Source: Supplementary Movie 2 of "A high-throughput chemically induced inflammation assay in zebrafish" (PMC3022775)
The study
The authors add copper sulfate to the water of living zebrafish larvae as a chemical damaging agent for the sensory hair cells of lateral line neuromasts (small sensory organs on the body surface), and study innate immune cells in these animals.

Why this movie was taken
It is a close-up, live view of a neuromast under copper. The larva carries two transgenes: cldnB::GFP (green), which labels neuromast cells, and lysC::DsRED2 (red), which labels myeloid leukocytes (most likely neutrophils, with macrophages also labelled early in development). Bright field is shown in grey. The larva was treated with 50 µM CuSO4 for 5 min, then mounted in agarose containing 50 µM CuSO4. Single panel, confocal, ×40 objective; three z-planes combined per time point. The stated interval is 60 s; the stated duration differs (1 h in the caption, 100 min in the methods), and the printed clock runs from about 10:10 to 11:41 PM, with overlapping seconds digits. There is no untreated control in this movie. Scale bar 50 µm.

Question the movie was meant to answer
What do the neuromast cells and the labelled leukocytes do over time during copper exposure, in shape, arrangement and position?

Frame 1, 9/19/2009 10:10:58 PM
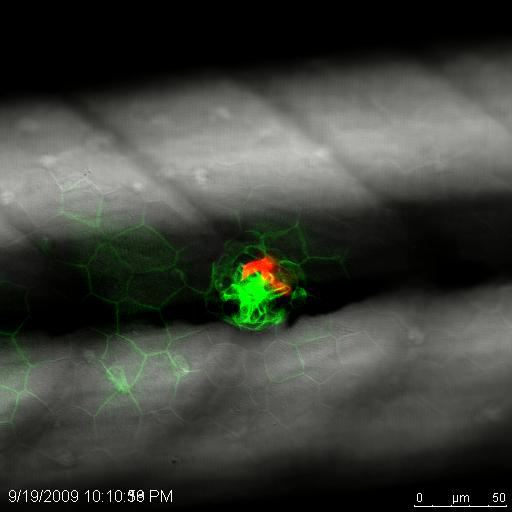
This is a lateral line neuromast, a flow sensor in the skin of the larva's flank. Normally, central hair cells project bundles into a gelatinous cupula and signal water movement to sensory neurons, while support and mantle cells surround them, insulate them and replace lost hair cells. In other work, copper rapidly kills hair cells, largely through oxidative stress, and draws in leukocytes. The movie asks how this epithelium and the lysC::DsRED2 myeloid cells behave as exposure continues.

The neuromast is still a compact, roughly round organ, but this is not a pre-injury baseline, since copper has already acted for at least 5 min plus mounting time. cldnB::GFP outlines its crowded cells, with an intense central mass and curved peripheral profiles, and faintly marks the large polygonal cells of the surrounding skin. The dense, irregular core may reflect already distorted cells, or simply tightly packed membranes; GFP alone does not identify dying hair cells.

At least one leukocyte is already at the organ, with a broad body against the core and an extension along its flank, a shape that suggests active crawling. It was probably recruited by damage signals, though it could have been patrolling beforehand. With three planes combined, overlap does not prove that it has entered the epithelium.

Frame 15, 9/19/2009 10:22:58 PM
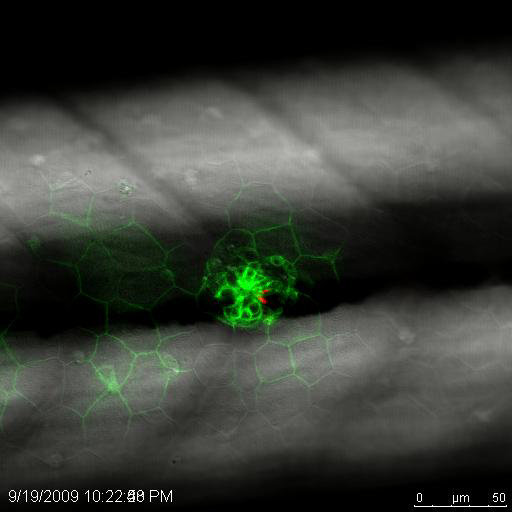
The leukocytes are patrolling the injured neuromast rather than settling in it. lysC::DsRED2 signal arches over the core, then within about three minutes appears as a compact body on the opposite flank, later as a crescent there, then along the lower rim, and finally as slivers beside the core. If this is one cell, it covered roughly 30-40 µm in that first move, about 10-15 µm/min, which fits neutrophil-like crawling. Faint signal on the far side, which drifts outward while the crescent is present, suggests a second cell, so identity is uncertain. The slivers probably mean that a cell has squeezed between neighbours or left the imaged planes, not that it has died.

The cldnB::GFP core loosens from a dense mass into radiating, separately outlined cells, the dark hollows already present at its flanks widen, and ring-like profiles become clearer at the rim. Cell loss or swelling, leukocytes prying cells apart, or a focus shift could explain this; the leukocyte fits closely into one hollow when it is there. The surrounding skin mesh stays intact, so the clearest disruption is in the neuromast. One isolated body in the skin over the muscle block, smooth until about 10:21, turns granular by 10:22, perhaps a solitary skin cell that is also damaged.

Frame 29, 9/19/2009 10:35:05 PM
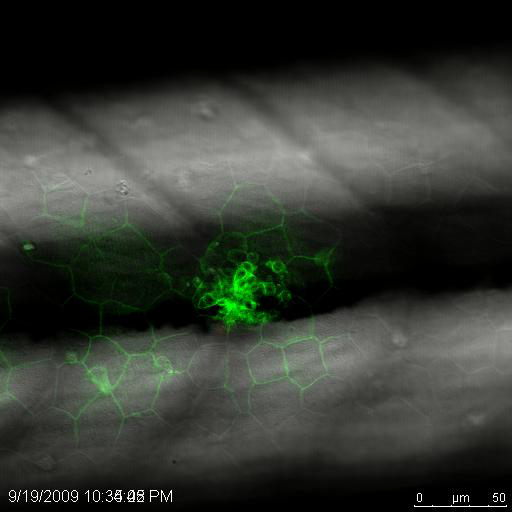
The neuromast is losing its cohesion as an epithelium. Its radiating, tightly packed cells give way to rounded cldnB::GFP profiles, several standing apart at the flanks, and the smooth lower rim becomes ragged. This probably reflects copper-stressed cells swelling, rounding up and losing adhesion. In other work, moderate to high copper exposure damages support cells as well as hair cells [PMC3475690], but the marker cannot say which are dying here. Part of the skin mesh becomes sharper meanwhile, so a slow focal drift contributes, but it does not readily explain why the cells change shape and spacing.

The slivers did not mark a dying leukocyte: by 10:24 a broad lysC::DsRED2 body fills the same flank, curved around a rounded cell, perhaps probing it; engulfment is not shown. The signal then passes over the top of the core to the opposite side and, by 10:30, lies as an elongated cell just outside the organ, most simply one cell crawling across and out. Almost no leukocyte signal remains by 10:33, and none is clear at 10:35. Rounding persists without leukocytes, which argues against their prying as its sole cause.

Well away from the organ, a soft cldnB::GFP body in the skin becomes compact and refractile by 10:35, perhaps a second solitary skin cell rounding up.

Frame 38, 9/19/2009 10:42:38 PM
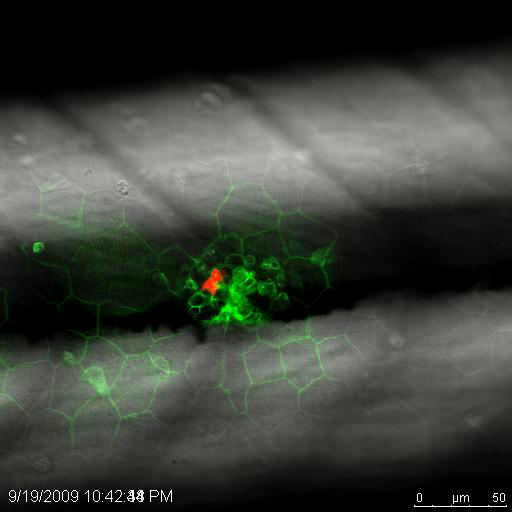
A leukocyte crosses the damaged neuromast from one flank to the other, so the absence was temporary. Faint lysC::DsRED2 signal reappears at the far lower rim by about 10:38, and near 10:39 a wedge-shaped body lies between the far-flank cells and the core with its tip against the core. A minute later a small body is on the opposite side of the core, about 20 µm away, with a thin trace of signal still reaching across the core's stalk; it then sits roughly 12 µm farther up that flank as a full cell body by 10:41. The simplest reading is one cell squeezing through or beneath the narrow base of the core, although two cells are possible. In the last minute it moves little but changes from domed to lobed between the core and detached cells, suggesting that it is probing the gap. No cldnB::GFP material is clearly inside it, so engulfment remains unproven.

The epithelium was already separating before this arrival. The remaining core narrows into a column with a splayed base, while rounded cells stand more clearly apart on both flanks. Continuing copper injury probably drives this loss of adhesion, with the leukocyte perhaps widening spaces locally. The skin junctions remain continuous, but the rounded skin body away from the organ now carries much brighter cldnB::GFP signal, consistent with a shrinking cell.

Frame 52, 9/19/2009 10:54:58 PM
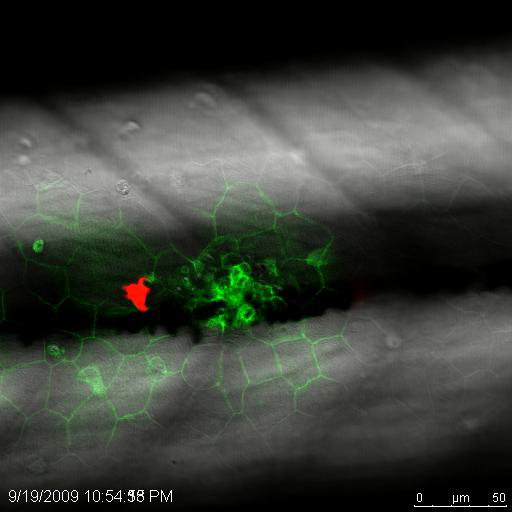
A leukocyte probes the damaged neuromast again, then crawls away along the flank's midline. lysC::DsRED2 signal thins to slivers among the rounded cells, broadens above and then against the top of the core between about 10:45 and 10:47, and slips down the near flank as a sliver before it is lost near 10:48. About a minute later a compact cell appears some 12 µm farther down the same flank, probably the same cell after passing through a deeper plane. It pauses, stretches out and covers roughly 30 µm in about 5 min, around 6 µm/min. It ends broad and lobed, some 25-30 µm beyond the rim, so it is still motile and appears to be leaving, though it may return. Faint signal beyond the other side indicates a second leukocyte, probably out of focus.

The epithelium keeps breaking down. Several rounded cldnB::GFP profiles on the flanks fade or disappear, leaving a branched core with dark gaps and a swollen, ring-like cell at its base. Lysis, shedding or leukocyte clearance could each remove these cells, and a small focus change may contribute; no uptake is visible. The skin mesh remains continuous, yet another isolated skin body, soft until about 10:43, becomes compact and bright by 10:47 without a leukocyte nearby.

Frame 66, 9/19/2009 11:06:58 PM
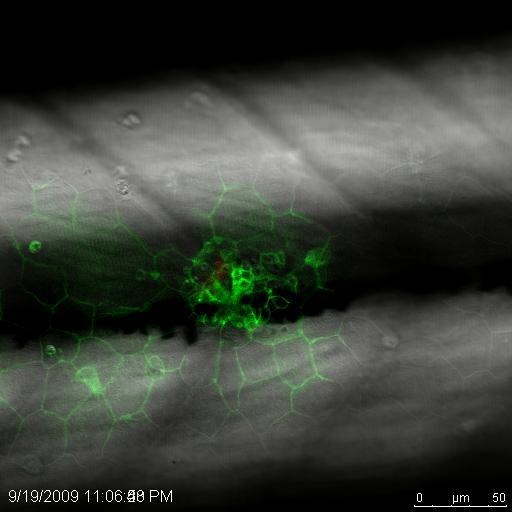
Two leukocytes survey the neuromast from opposite sides. As the cell that had left elongates and turns back to the rim, the faint second cell sharpens and crawls in from the other side. By about 10:58 the second cell lies branched among rounded cells there, probably probing them. The first hesitates at the rim, then apparently continues past the organ and out over the adjacent muscle block by 11:02, at nearly 20 µm/min, faster than in its earlier departure. So it briefly returned and left again, suggesting that any attraction to the damage is transient or competes with other cues. The second cell dims as it leaves the far flank, and a faint lysC::DsRED2 trace shifts across the base of the core over the next four minutes before it strengthens on the opposite side by 11:05 and moves outward by 11:07. Probably it tunnels beneath the core; uptake is not shown.

The epithelium stays disorganized, with a dark gap partly separating the upright core from a basal cluster. Ring-like cldnB::GFP profiles are again clear on both flanks, so their earlier fading was probably partly a focal change rather than all cell loss. The skin mesh remains continuous.

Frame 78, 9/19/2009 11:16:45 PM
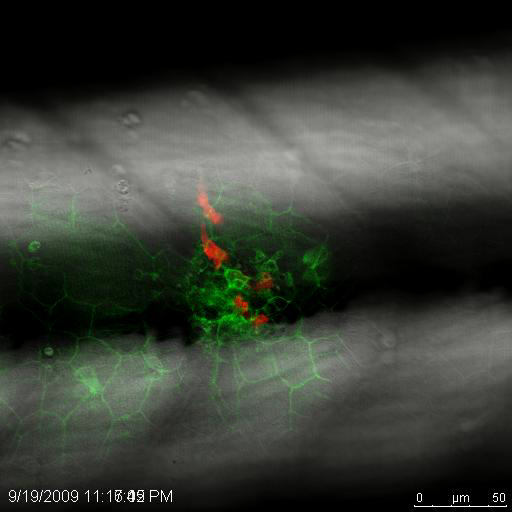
After a lull, two leukocytes return to the damaged neuromast, probably drawn by persisting damage cues, although patrolling could also bring them back. The dim cell beside the core apparently leaves: faint lysC::DsRED2 lies outside the rim at 11:08 and near 11:12, and none is clear at 11:13. By 11:15 an elongated cell lies between the core and the detached cells on the opposite flank. About a minute later it has lobed protrusions there, and a second elongated cell has appeared over the muscle block, close to where a leukocyte was last seen at 11:02. At the latest time point the signal is split among two elongated bodies leading down to the upper edge of the organ and three smaller patches among the damaged cells. This does not show five cells: the larva shifted while the combined planes were being recorded, so each of two moving leukocytes could appear more than once. The upper pair is best read as one cell crawling quickly toward the organ. Engulfment is still not shown.

Until 11:16 the cldnB::GFP core stays fragmented, with dark gaps opening near its base, consistent with continuing loss of adhesion. Its sudden softening now coincides with blurred, partly doubled skin junctions and is not evidence of a new collapse.

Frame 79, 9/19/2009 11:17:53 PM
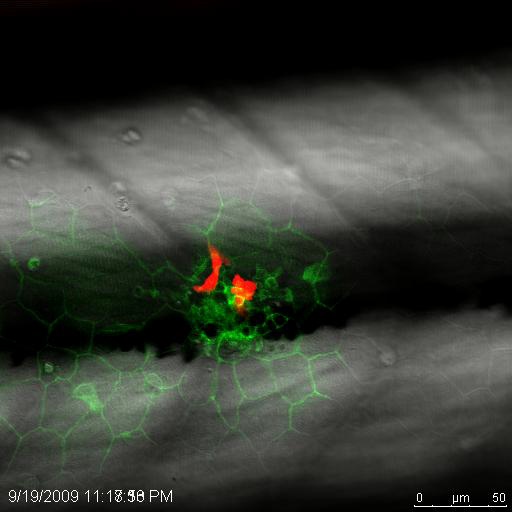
Two leukocytes now work at the damaged neuromast, one at its upper edge and one against the core. The lysC::DsRED2 signal forms two solid bodies, which supports the two-cell reading, although another could have left the imaged planes. After allowing for a shift of the whole larva by about 9 µm, the elongated leukocyte lies some 40 µm nearer the organ than two minutes ago, about 20 µm/min, but it has barely advanced since the last time point. Its lower end bends across the top of the organ, suggesting that it has arrived and begun probing.

The other leukocyte is broad and lobed, and it overlaps a cldnB::GFP-outlined cell that was already at about this place in the core. It has probably climbed onto or around that cell. This is the closest sign yet of possible engulfment, but stacked planes would look the same.

The skin junctions are sharp again, more so than before the shift, so the focal plane has probably changed and small differences in the core cannot be read as new injury. The damage that was clear beforehand persists: round dark spaces at the base, probably swollen cells or gaps left by lost ones, and ring-like cells beside it.

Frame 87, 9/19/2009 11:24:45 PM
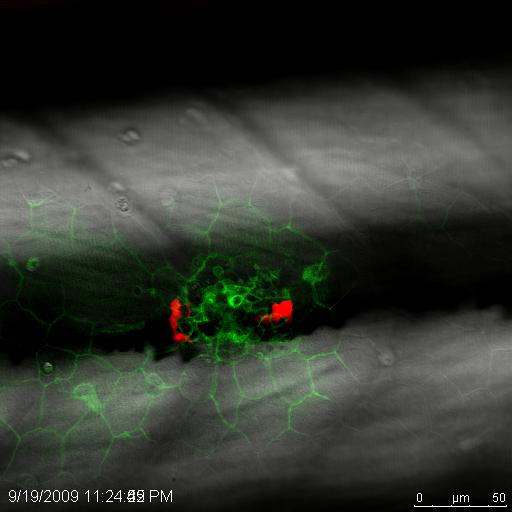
Two leukocytes keep sampling the damaged cells, and the closest sign of engulfment now looks more like passing contact. The elongated cell apparently leaves the top of the neuromast, slips down the near rim as slivers and reaches the lower corner by about 11:22 (roughly 10 µm/min, if it is one cell). It then turns back and spreads as a crescent along that rim. The second leukocyte shuttles between the core and the rounded cells on the far flank. Near 11:21 its lysC::DsRED2 body encircles a round dark space there, probably wrapping a cell, but it opens again within about a minute, leaving ring-like cldnB::GFP profiles still visible. It returns to the core, then ends on the far flank again.

The bright ring-shaped core cell it covered at 11:17 remains in place, so that cell was not removed whole; nibbling of fragments cannot be excluded. The core stays an open lattice of separate outlines, while the skin mesh remains continuous.

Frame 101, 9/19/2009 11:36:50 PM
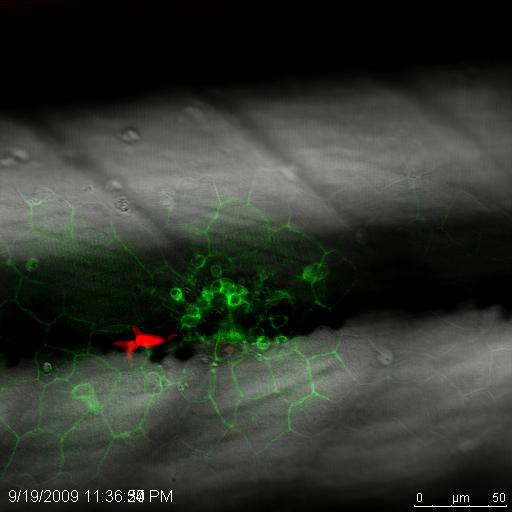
The leukocytes keep making short visits, while the neuromast breaks down further into separate rounded cells. By 11:26 both lysC::DsRED2 cells have moved inward from opposite flanks against the core, and near 11:27 one stretches down along its stalk. By 11:29 only faint signal remains, at and below the basal edge, so they have probably gone deeper or left. One, or a new arrival, probes the far-flank cells from about 11:30 to 11:33. Meanwhile a faint trace passes from the base out over the neighbouring muscle block and sharpens into a cell that first moves away, then turns round and crawls back at roughly 12-15 µm/min. So a leukocyte probably left beneath the skin and reversed. It ends beside the near rim with several pointed protrusions, one toward the organ, suggesting that damage cues still attract it. From about 11:35 a weak lysC::DsRED2 patch also stays under the base, perhaps the other leukocyte in a deeper plane.

Wide dark spaces now flank the cldnB::GFP core's stalk, and bright ring-shaped cells stand out at its near flank and base, consistent with swelling and lost adhesion. These cells persist without visible leukocyte contact, and no uptake is visible. The skin mesh holds, but small round bodies beside nearby skin cells may be blebs or shed fragments, so injury is probably not strictly confined to the neuromast.

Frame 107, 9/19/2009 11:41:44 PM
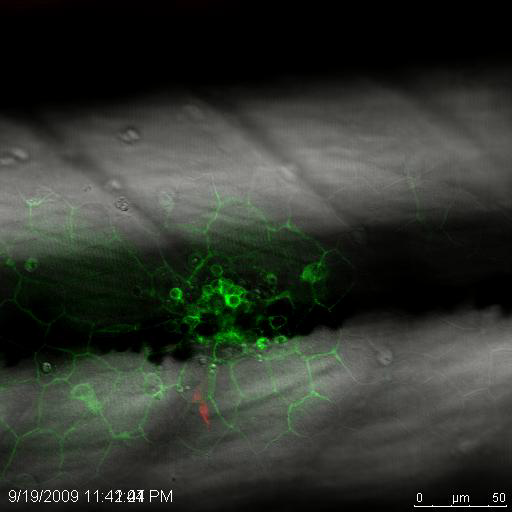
A leukocyte makes another brief contact with the damaged neuromast, then leaves the imaged planes or withdraws. Its lysC::DsRED2 body pulls in its pointed protrusions and reaches the near lower rim, where at 11:37-11:38 it forms hollow rings. These could be phagocytic cups or vacuoles, or simply a cell curling around an unlabelled object. Its tip briefly overlaps cldnB::GFP signal, but no labelled cell is seen taken inside, so uptake remains unproven.

By about 11:39 the cell is compact and rounded, and a minute later it is gone from the rim. Over the same minute the weak patch under the base of the organ also fades, and faint signal appears over the adjacent muscle block and stretches away at roughly 8 µm/min. Either cell could be the one departing, since each would have had to move more than 20 µm in that minute, so a withdrawal by the rim cell is plausible but not shown.

The epithelium changes little: the bright ring-shaped cells and dark spaces persist, and the skin mesh stays continuous. After 90 min, repeated visits have not visibly cleared the damaged cells, and the organ shows no regained cohesion while copper remains.

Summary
A neuromast senses water flow with hair cells, which surrounding support cells hold, insulate and replace. Under copper, this epithelium loses cohesion while motile leukocytes repeatedly inspect it. At 10:10, already after copper exposure, the cldnB::GFP cells are compact and one lysC::DsRED2 cell touches the core. The core loosens by 10:22, and by 10:35 to 10:42 rounded cells stand apart on its flanks. Dark spaces and bright ring-shaped cells dominate by 11:36 to 11:41, probably reflecting swelling, rounding and lost adhesion. Over the movie the cldnB::GFP signal in the organ falls by nearly half while the skin mesh does not dim, which bleaching alone would not explain, although focal drift and a shift of the larva near 11:17 contribute.

Leukocytes come and go: almost none are visible at 10:35, one crosses the organ by 10:41, two visit around 10:58, two are at the organ from 11:17 to 11:27, and one is at the near rim until 11:39. They crawl at roughly 6-20 µm/min, changing between compact, lobed and elongated shapes, and several times a cell seems to squeeze across or beneath the core. Much of the skin mesh stays continuous, so the clearest breakdown is in the neuromast. Neither clearance of the damaged cells nor recovery is seen.

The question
The movie answers it partly. Neuromast cells change from a packed organ to separated, rounded profiles (10:10 versus 10:42, 11:06 and 11:41). Labelled leukocytes change shape, contact the core and flanks, leave and return (10:10, 10:41, 11:02, 11:17, 11:36).

It does not show which cells die, because cldnB::GFP marks neither hair cells specifically nor death. Combined planes leave leukocyte numbers, identities and entry into the epithelium uncertain, and engulfment unproven. Without an untreated control or a pre-copper baseline, copper is the likely but untested cause, and light exposure or mounting could contribute. Recruitment cannot be separated from normal patrolling here: in other work one or two macrophages sit within 25 µm of uninjured neuromasts [PMC7820375]. The paper's lower-magnification movie does show two marked leukocytes travelling to a neuromast and then being repeatedly found at it.

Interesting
1. A bright ring-shaped core cell seems to persist from 11:17 to 11:41 despite leukocyte contact. Leukocytes may probe without eating whole cells, or the cell may still be alive. Confidence is moderate for persistence and low for the reason. Test with a death dye, a hair-cell reporter and fast, full z-stacks.

2. A leukocyte encircles a dark space near 11:21, and another forms hollow rings at 11:37-11:38. These could be attempted phagocytosis, vacuoles or simple curling. Confidence in the shapes is good, but in uptake low. Test with membrane and acidic-compartment markers, plus separate neutrophil and macrophage reporters.

3. Three isolated skin bodies away from the neuromast turn granular or compact one after another, at about 10:22, 10:35 and 10:47, two of them with a burst of cldnB::GFP signal, and all remain to the end with no leukocyte beside them when they change. Copper may be killing or extruding solitary skin cells, perhaps ionocytes or chemosensory cells; dye-labelled spots on the skin also fade in the lower-magnification movie, though dye loss could explain that. Confidence is good that the bodies change and low for what they are. Test with ionocyte and chemosensory markers, a death dye and imaged controls without copper.

